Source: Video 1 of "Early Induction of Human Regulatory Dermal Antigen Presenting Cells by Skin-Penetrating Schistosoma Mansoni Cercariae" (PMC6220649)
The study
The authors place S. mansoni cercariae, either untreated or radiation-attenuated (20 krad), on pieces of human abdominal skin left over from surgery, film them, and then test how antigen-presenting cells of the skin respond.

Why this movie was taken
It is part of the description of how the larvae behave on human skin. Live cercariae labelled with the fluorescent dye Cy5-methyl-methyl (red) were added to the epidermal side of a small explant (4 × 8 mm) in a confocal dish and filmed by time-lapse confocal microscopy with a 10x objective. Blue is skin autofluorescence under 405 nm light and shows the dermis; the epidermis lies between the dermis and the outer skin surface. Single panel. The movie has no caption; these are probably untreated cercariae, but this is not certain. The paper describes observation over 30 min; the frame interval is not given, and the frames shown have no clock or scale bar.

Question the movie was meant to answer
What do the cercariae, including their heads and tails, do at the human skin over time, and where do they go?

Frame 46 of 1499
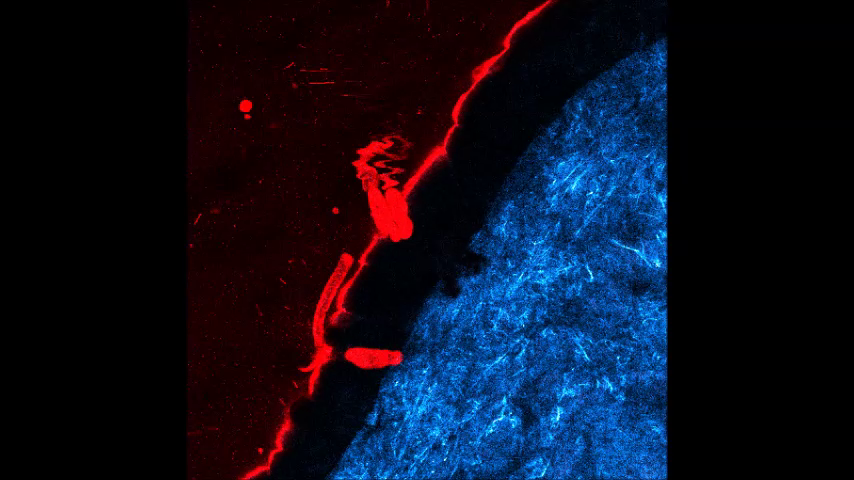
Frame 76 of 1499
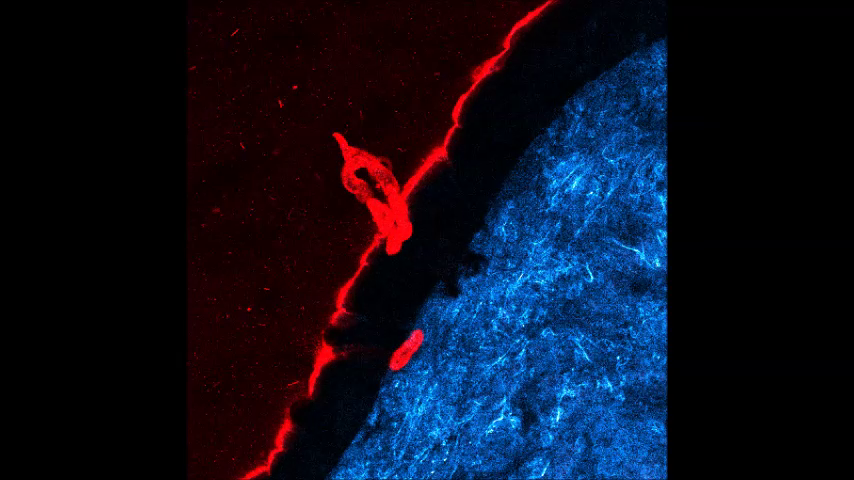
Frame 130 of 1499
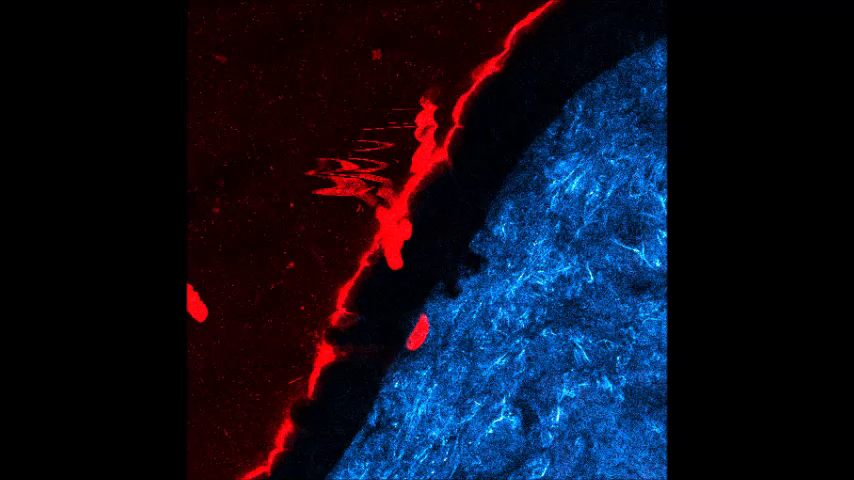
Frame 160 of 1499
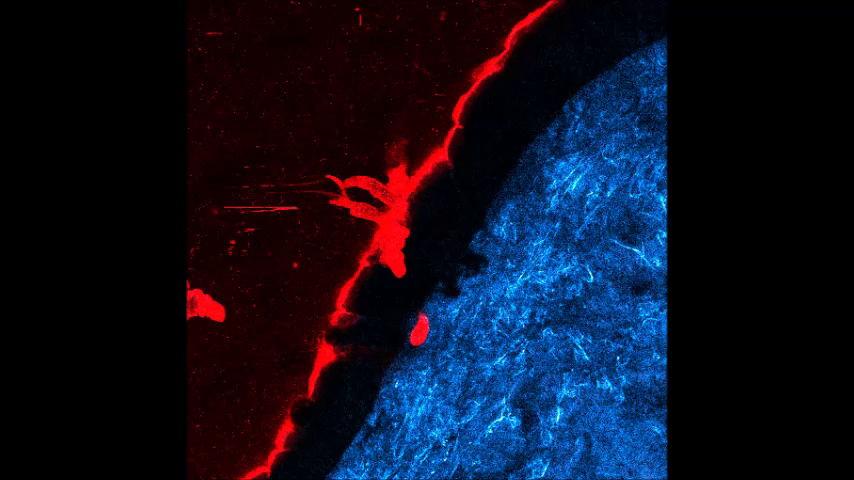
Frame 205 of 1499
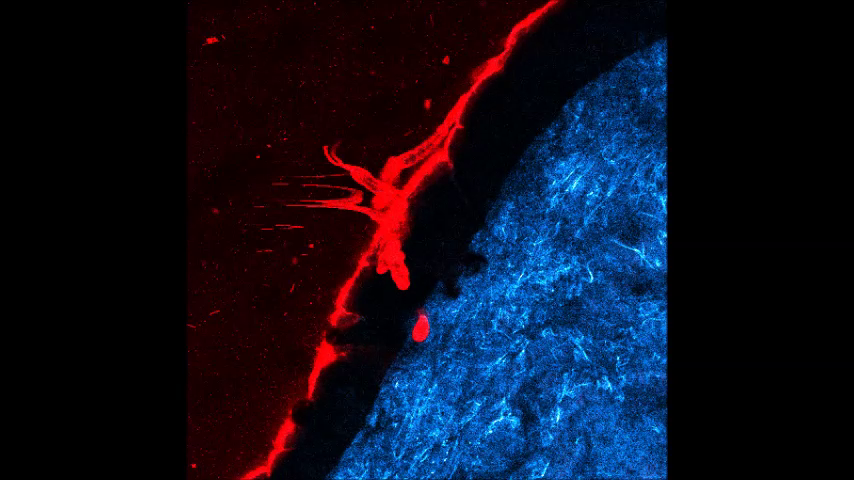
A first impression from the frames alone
Fast run through the epidermis, turn along the border, then arrest with a shrinking outline. Seen: the larva crosses the epidermis by about frame 46, lies along the dermal margin at 76-86, and becomes a short teardrop that keeps its place from about 160. Known: the basement membrane is a distinct barrier, and larvae pause near the base of the epidermis. Inference: the turn looks like active steering or deflection at a barrier. The shrinkage could be contraction, or a body continuing out of the imaging plane, in which case the arrest would be only apparent.

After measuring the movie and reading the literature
Skin larva's shrinking stop is mostly slicing
One schistosome larva crosses the outer layer of human skin in minutes, bends where the deeper layer begins and seems to stop and shrink, but it most likely shrinks because its body slides out of the thin slice the microscope sees, at a place that had already given deep-layer signal.

What cannot be tested comes first: there is no z-stack, no basement-membrane stain and no viability dye, so depth, barrier contact and life are inferred.

One Schistosoma mansoni larva in Video 1 sheds its tail, runs straight through the epidermis, bends where autofluorescent dermis begins, and ends as a small still teardrop. I confirm this sequence in 1 of 1 larva that reaches the border; two others stop in mid-epidermis.

The larva is about 60 px long at frame 46 (about 140 um by the Fig 2 scale bar). By frame 76 its axis has swung by about 50 degrees. It does not run along the edge at first: at frames 70-100 it is about 25 degrees off the local margin, and its outline passes from about 10% to fully inside the early blue mask by about frame 121. This is an oblique entry that ends nearly parallel.

The shrinkage is best read as a body leaving the optical section. From about frame 115 the front tip stays put while the rear advances until about 220. Length halves and width does not grow, which speaks against contraction, and dim red appears ahead of the fixed tip. Drift is below 1 px and dermis sharpness is flat. In Video 2 the same measurement catches real exits: 4 of 4 bodies shorten and 3 of 4 vanish, all in space without early blue signal, so shrinking is not special to the border. One result does not fit simple sliding: at frames 235-310 the outline narrows with little change in length. A depth or sideways shift, or some real narrowing, is also needed.

The early arrest is therefore apparent. After about frame 330 the visible remainder is truly still while a free cercaria keeps moving; the hidden front is not seen.

Active steering is not shown. The turn begins at the blue edge, and 1 of 4 larvae in Video 2 also turns when nearing it, but larvae in mid-epidermis curve mildly too.

The paper states that all penetrating larvae halted at the epidermal-dermal junction and uses this larva in Fig 2A. Yet the larva's final place had dermal-level blue that fell by half on arrival, and the drawn membrane passes on its dermal side. It may have entered superficial dermis within minutes; Video 2 could not test this. Sections of human skin already show about 10% of larvae in superficial dermis at 30-120 min.

Overall: a real sequence whose endpoint is in the source paper, with a shrinking outline that is most likely an imaging effect. Single-plane films alone cannot establish a halt at the junction.

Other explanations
1. Muscular contraction at a barrier (about 12%). For: shorter teardrop, late narrowing. Against: constant volume should thicken the body; width falls; red glow ahead of a fixed tip.
2. Death, lysis or dye loss (about 3%). For: later stillness. Against: mean red 223-236, area steady from about 330 to the end. Viability itself is untested.
3. Drift or refocus (under 2%): drift at most 0.8 px, dermis sharpness flat. The other two larvae give no area control for frames 115-300, since they are still entering then.
4. Turn unrelated to the border (about 50%). For: the two larvae in mid-epidermis also curve, though mildly, and without touching the border. Against: this turn starts when the front meets the blue edge, and larva 2 in Video 2 also turns as it nears the edge.
5. Larva never in dermal space, but beneath it along the cut face or a tilted junction (about 50-60%). For: tissue seen in side profile, no z-stack, possible 405/633 nm offset. Against: see novel_case.

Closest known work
PMC6220649 (opened): same larva and movie; reports the halt at the junction; not the turn, shrinkage or exit from the plane.
PMC2467291 (opened): nearest independent paper; human skin sections at 30 and 120 min, about 90% of invaded larvae in epidermis and about 10% already in superficial dermis. Same species and host; fixed, no tracks. Left as new: only the timing in one live larva.
PMC2759291 (opened): live confocal of labelled cercariae in mouse pinna, burrowing and onward migration to 2 h; different host, no junction track in passages read.
PMC7117656 (opened): review; epidermis breached within minutes, residence for hours to days.
PMC5017621, PMC3181243: seen in searches, not opened. No search hit described a turn along the junction; paywalled work was not reachable.

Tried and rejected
Dermal edge from the whole-movie median: replaced by an early-frame edge. Threshold sweep 20-75: depth changes, outcome does not. Red intensity as volume: rejected, saturated. Pair area as a control for frames 115-300: withdrawn; the pair is two separate larvae still entering then, steady only from about 361, and they are not U-bent singles as I first read them. Dermis sharpness used instead. Video 2 blue-occupancy test: first run failed on memory; rerun in a check and rejected because a gap was there before the larvae. Maximum projection: disfavoured, since blue drops on arrival.

